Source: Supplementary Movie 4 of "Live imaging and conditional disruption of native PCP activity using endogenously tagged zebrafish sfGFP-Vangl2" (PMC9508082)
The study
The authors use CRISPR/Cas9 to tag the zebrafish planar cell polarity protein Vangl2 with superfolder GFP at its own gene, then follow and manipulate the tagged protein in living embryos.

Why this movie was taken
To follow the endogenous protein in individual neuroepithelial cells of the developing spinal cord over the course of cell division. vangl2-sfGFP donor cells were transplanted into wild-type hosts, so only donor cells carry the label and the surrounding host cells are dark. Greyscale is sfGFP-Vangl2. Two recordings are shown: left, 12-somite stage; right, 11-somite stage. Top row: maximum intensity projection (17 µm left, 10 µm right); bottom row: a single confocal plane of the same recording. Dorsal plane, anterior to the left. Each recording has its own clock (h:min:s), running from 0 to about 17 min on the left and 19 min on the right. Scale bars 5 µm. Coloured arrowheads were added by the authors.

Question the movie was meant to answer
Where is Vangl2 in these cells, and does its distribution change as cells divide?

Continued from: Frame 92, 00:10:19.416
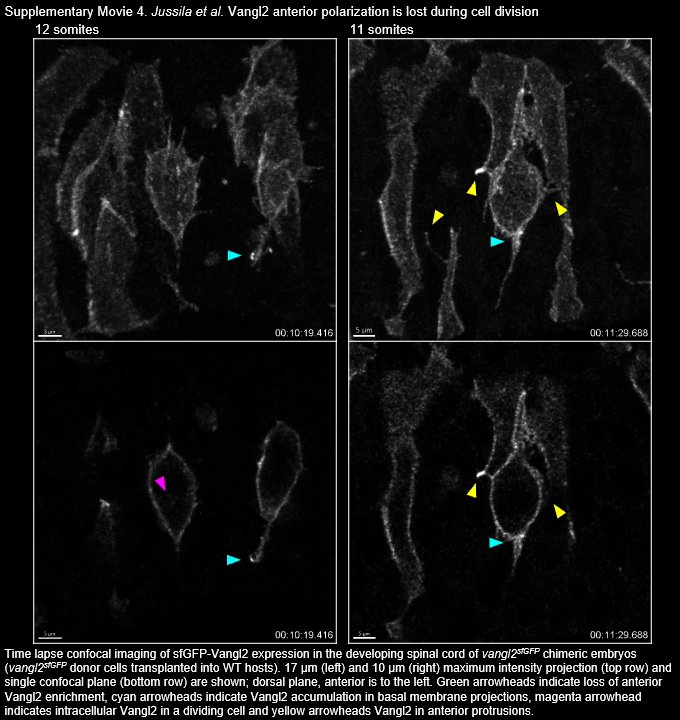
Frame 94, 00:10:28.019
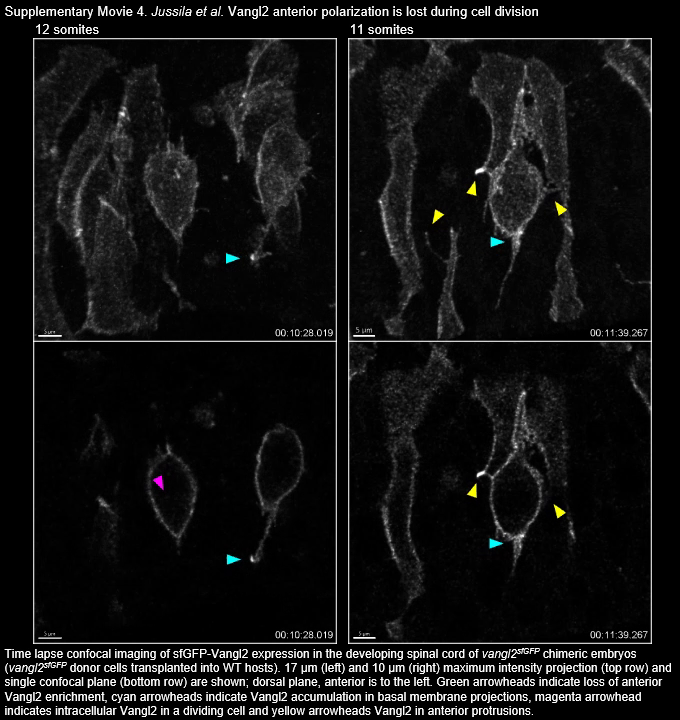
The posterior neuroepithelial cell at 12 somites is now following the marked cell toward rounding, but it keeps its anterior Vangl2 enrichment as it does so. In one step between scans, its body becomes a fuller, smoother oval on a thinner basal stalk. In the single plane the separate bright patches have merged into a more continuous anterior line, still about one and a half times as bright as the posterior edge. The marked cell had lost most of its bias by the time it was this compact, so gathering of the body does not by itself erase polarity. Vangl2 also stays concentrated at the stalk's tip, where the hook has compacted into a spot (cyan), so this basal pool outlasts much of the shape change.

The marked cell smooths into a teardrop and loses many short side filaments, probably as retraction fibres detach or are drawn in. A bright streak persists over its upper body in the projection but is absent from the single plane, so it could be a surface fold or an internal pool.

The 11-somite cells look unchanged, probably because the same scan is repeated.

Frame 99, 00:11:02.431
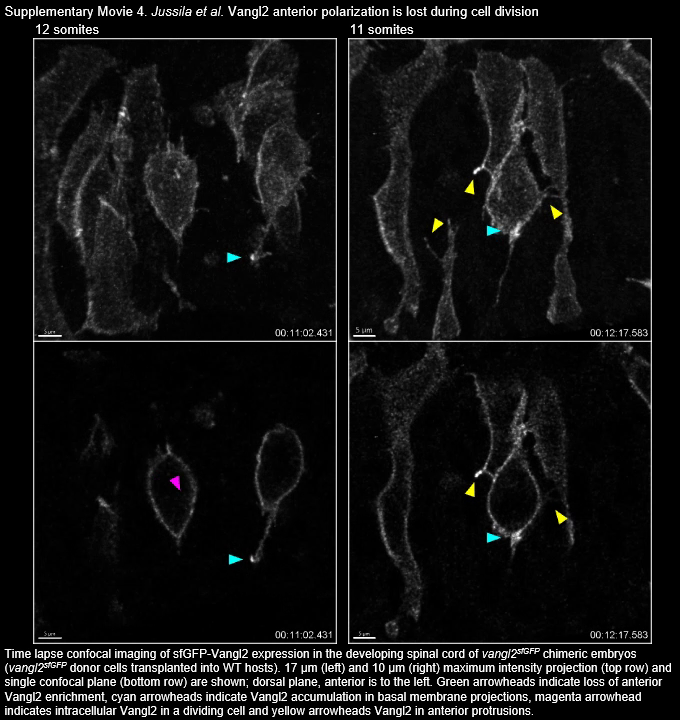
The central neuroepithelial cell at 11 somites keeps loosening from its donor neighbours while pulling in its basal end, and Vangl2 still shows no clear anterior bias. In one step between scans, the gapped web above it condenses into a narrower strand with a brighter node, and a longer slit opens between it and the posterior cell. The node could be crowded membrane from the withdrawing upper process. Its body looks like a teardrop in the single plane, drawn toward the strand above, so contacts there probably still pull against rounding.

The basal stalk shortens and its Vangl2 compacts into a bright patch against the body, while the trailing filament stays thin and dim. This again favours crowding or retention at the filament's base.

The posterior cell's looped anterior process becomes a thin, dim arch spanning the slit, and the bright rod becomes beaded, so protrusions rearrange around the rounding cell. The most anterior cell bulges but keeps a brighter anterior edge.

The 12-somite cells look unchanged, probably a repeated scan.

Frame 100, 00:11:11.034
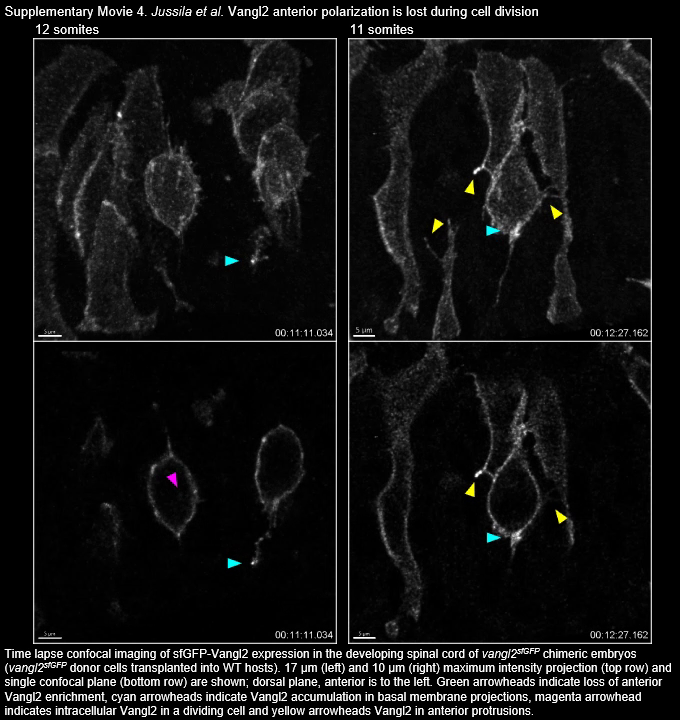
The posterior neuroepithelial cell at 12 somites is withdrawing from its basal attachment as it rounds, while its anterior face keeps more Vangl2. In one step between scans, its basal stalk thins into a beaded, gapped thread, and its body stays oval with an anterior edge about 1.6 times as bright as the posterior edge in the single plane. The Vangl2 spot at the thread's end (cyan) stays in place and stays bright, so the pool is probably still held at a basal contact while membrane between it and the body is drawn in. In the projection, the anterior line looks patchy, so the enrichment is uneven along the face but not lost.

The marked cell changes from a teardrop to a fuller oval as its lower taper shortens, with short bristles along its sides and a fine filament at its upper end. Vangl2 surrounds it without anterior excess. The streak over its upper body breaks into smaller, dimmer spots, but none is convincing inside the cell in the single plane.

Elongated cells farther anterior keep their anterior lines. The 11-somite cells look unchanged, probably a repeated scan.

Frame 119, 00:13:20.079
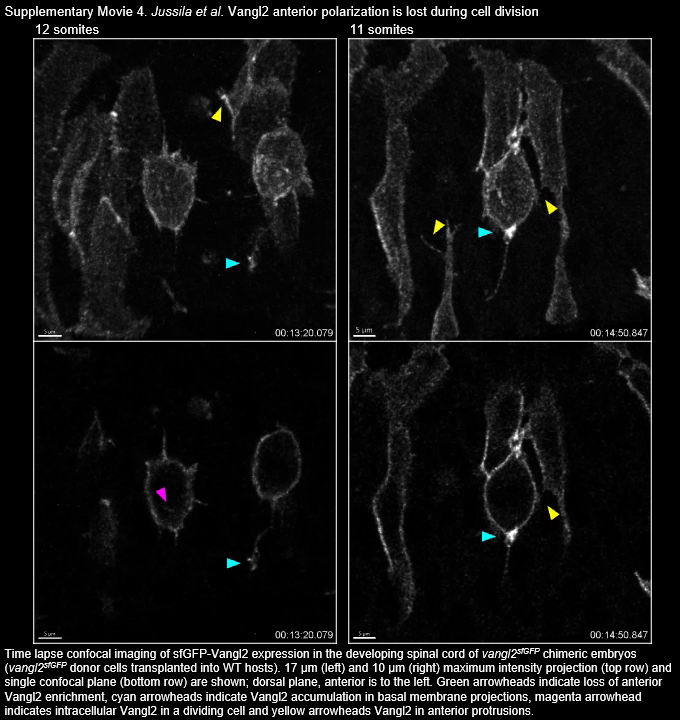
The marked neuroepithelial cell at 12 somites now shows its first convincing intracellular Vangl2. In the scan at 11:54 a compact spot (magenta) lies well inside the outline in the single plane, about as bright as the brightest surface membrane, and one scan later it has given way to a faint patch. A brief internal spot fits an endocytic vesicle moving through the plane, although an infolding of membrane cut across could look the same. Nearly all Vangl2 is still at the surface. The cell becomes blunt, with spiky corners that are probably retraction fibres, and its basal thread fades from view.

Its posterior neighbour rounds further but keeps an anterior edge about one and a half times as bright as the posterior, and trails a dimmer basal cluster. The elongated donor cell nearby brightens along its anterior edge and shows a Vangl2-rich protrusion (yellow), so enrichment can build locally beside a rounding cell.

In the central 11-somite cell, anterior and posterior edges are similarly bright, while the stalk's Vangl2 compacts into an intense wedge above the dim filament. The strand above thickens into bright loops, so membrane crowding at sites of withdrawal probably contributes at both ends. The long-lived anterior rod shrinks to a small spot at the cell contact, through dismantling or withdrawal into the cell surface. No furrow can be seen.

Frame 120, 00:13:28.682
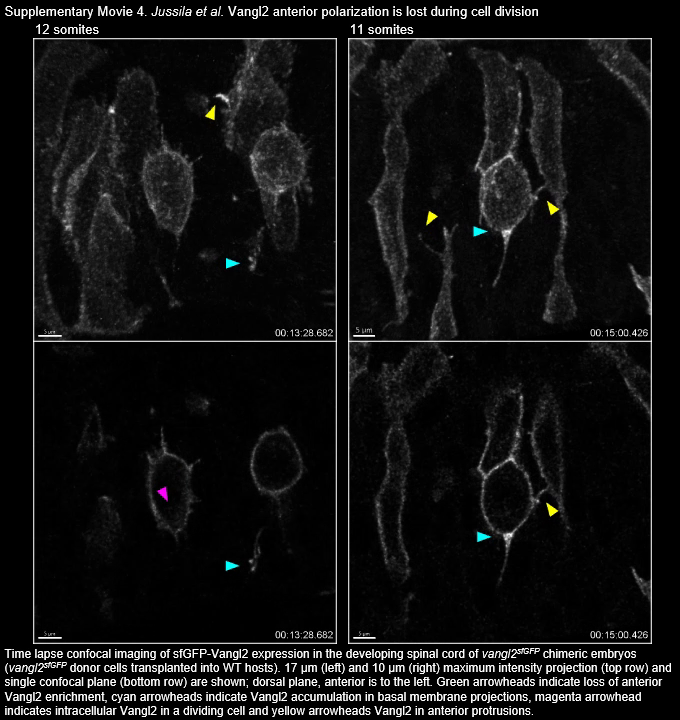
The central 11-somite cell and the posterior 12-somite cell are now at their most compact yet, but they differ in Vangl2. In one step between scans, the posterior 12-somite cell becomes nearly circular in the single plane, yet its anterior edge is still about 1.4 times as bright as its posterior edge, so a rounded shape and some anterior bias can coexist. Its basal cluster persists as small spots on a faint, gapped thread. The central 11-somite cell carries Vangl2 almost evenly around it. It loses the bright loops above it and settles into a smooth oval, suggesting that the withdrawing membrane has been resorbed or freed. Its bright border with the anterior donor cell probably sums two membranes. Its Vangl2 wedge shrinks while the filament below straightens and brightens, perhaps as protein or membrane redistributes into the tether.

Anterior protrusions remain active: the Vangl2-rich one at 12 somites bends into a bright hook, and the posterior 11-somite cell's process again touches the central cell. The most anterior 11-somite cell's edges look more alike than in the scan before, through a loss of enrichment or a focal shift. Below the marked cell only a few faint dots mark the basal thread, so whether it is still tethered cannot be told.

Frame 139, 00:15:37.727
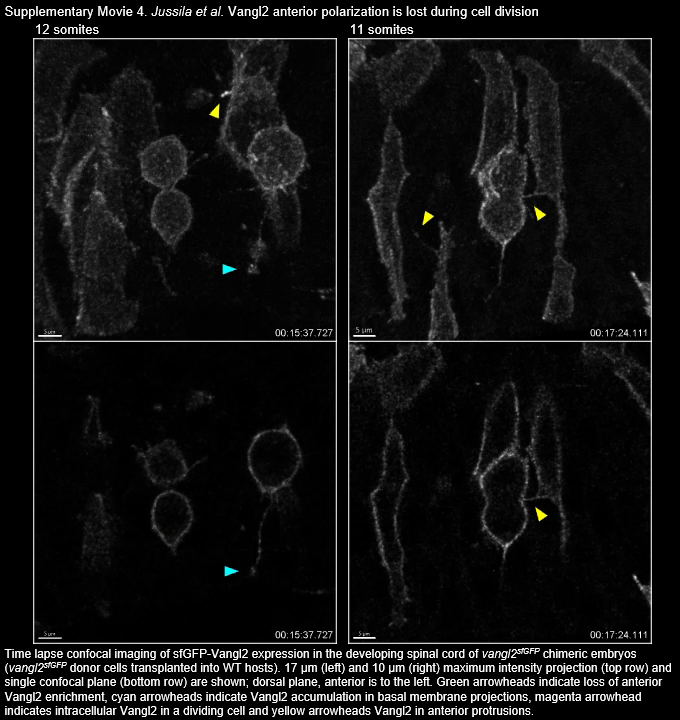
The marked 12-somite cell and the central 11-somite cell are now dividing, the first unmistakable cytokinesis here, and Vangl2 shows no clear anterior bias in either. The marked cell first lengthens and broadens, with another, fainter intracellular spot at 14:12; one scan later, at 14:55, its waist has pinched in, leaving two round daughters joined by a narrow neck. Its furrow, presumably an actomyosin ring, separates the daughters along the mother's former long axis, so the basal one inherits the tapered end. In the single plane Vangl2 outlines that daughter with only a slight anterior excess; the other is dimmer, perhaps cut at a different depth. Neither furrow accumulates Vangl2.

The central cell shows a shallower waist. Its basal wedge has dispersed while the thin filament persists, so this pool was temporary even though the tether was not. Bright ridges over its upper anterior side could be folded membrane or overlap with the anterior donor cell.

The posterior 12-somite cell stays round and undivided, and only now does its anterior excess fall to about 1.3 times, while its basal spot dims on a fine thread. Rounder cells therefore need not divide first. The nearby Vangl2-rich anterior protrusion shortens but persists.

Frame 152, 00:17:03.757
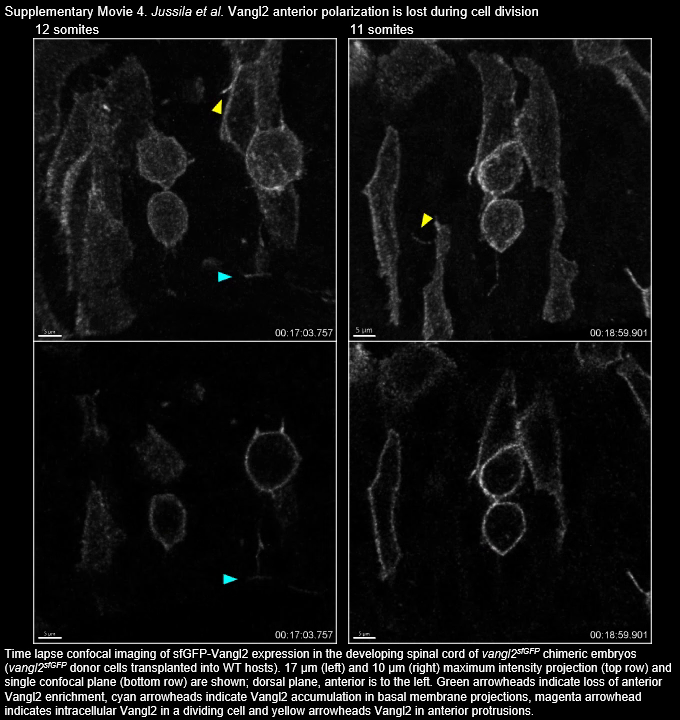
Both dividing cells have completed or nearly completed furrowing, and neither daughter pair shows convincing anterior Vangl2 enrichment by the end. In the central 11-somite cell, the shallow waist closes in one step between scans, leaving two rounded daughters by 18:02 on its own clock. The single plane shows Vangl2 around both; the upper daughter's brighter anterior rim borders the anterior donor cell, so two membranes may be summed there. The basal wedge has not returned, although a dim filament still trails from the basal daughter. At 12 somites, the daughters' neck becomes a thin link, probably an intercellular bridge.

In zebrafish, such mediolateral divisions at the midline place the two daughters on opposite sides, and the one nearest its basal surface may stay connected to it by a thin process throughout (PMC2791883). Whether these daughters repolarize is not shown; the recordings end too early.

The posterior 12-somite cell stays round and undivided with a slight anterior excess, while its basal Vangl2 spreads from a spot into a short bar, perhaps along a remaining contact. Its elongated neighbour's anterior protrusion thins and loses most of its concentrated Vangl2. At 11 somites, the posterior cell first reaches a process toward the daughters' junction, then loses it and spreads against its donor neighbours, while the forked cell keeps its own.

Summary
Vangl2 gives neuroepithelial cells an anterior-posterior difference, but their surfaces keep remodelling and dividing cells do not hold that difference reliably. At the start, elongated donor cells carry Vangl2 along anterior edges and in some anterior protrusions. The marked 12-somite cell loses it in two steps. Its shoulder cluster is gone by 3:44, while its anterior edge stays about 1.5 to 1.8 times as bright as its posterior edge until 5:18. The ratio then falls to about 1.4 at 6:01 and reaches parity by 7:27, as the cell shortens into a teardrop. It shows a clear intracellular spot at 11:54 and has furrowed by 14:55. The central 11-somite cell starts with little bias. It swells by 9:06 on its own clock, concentrates Vangl2 where its basal process retracts, disperses that pool and is two daughters by 18:02. The posterior 12-somite cell rounds from about 9:45 but keeps a 1.4- to 1.6-fold anterior excess while becoming nearly circular, falling to about 1.3 by 15:38; it is undivided at 17:04. Rising cortical tension probably drives rounding. Several elongated neighbours keep anterior lines, so the loss is not tissue-wide.

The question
Vangl2 is mainly at the cell surface, enriched anteriorly in many non-dividing cells, and this enrichment was lost before division in the one cell that tests it well. That is the marked 12-somite cell: compare the single planes at 0:00, 5:18 and 7:27. The posterior 12-somite cell shows only partial weakening (11:11, 13:29, 15:38) and does not divide. The central 11-somite cell hardly tests loss, because its edges were close from the start and a donor neighbour overlaps its anterior edge. Neither daughter pair shows convincing bias at the end. Basal accumulation is visible at 8:10 and 11:02. The answer is partial for mechanism: intracellular Vangl2 is convincing at 11:54 and fainter at 14:12, but both come after the bias had gone and nearly all signal stays at the surface. It is absent for repolarization, since recording stops just after furrowing.

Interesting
1. In the marked cell the edges became equal mainly because the posterior edge brightened, while the anterior edge hardly dimmed below the shoulder. This suggests spreading around the surface more than bulk removal, though a shrinking surface or steeper membrane could also brighten the posterior edge. Confidence is moderate, from one cell. Photoconverting anterior Vangl2 alongside a plain membrane label would separate these.

2. Rounding alone did not erase bias: the posterior 12-somite cell was nearly circular with an anterior excess, while the marked cell had lost its own as a teardrop. A cell-cycle signal might release Vangl2, with the two cells at different stages. The contrast is clear; the cause is a guess. A chromatin marker, with rounding blocked by a ROCK inhibitor, would test it.

3. Basal pools sat against the body in the central 11-somite cell but at the tether's far end in the posterior 12-somite cell, and the central cell's filament stayed with only the basal daughter. Such a process on the daughter nearest its basal surface is known (PMC2791883); whether its Vangl2 helps that daughter repolarize first is speculative. Cutting the filament and following both daughters for an hour would test it.

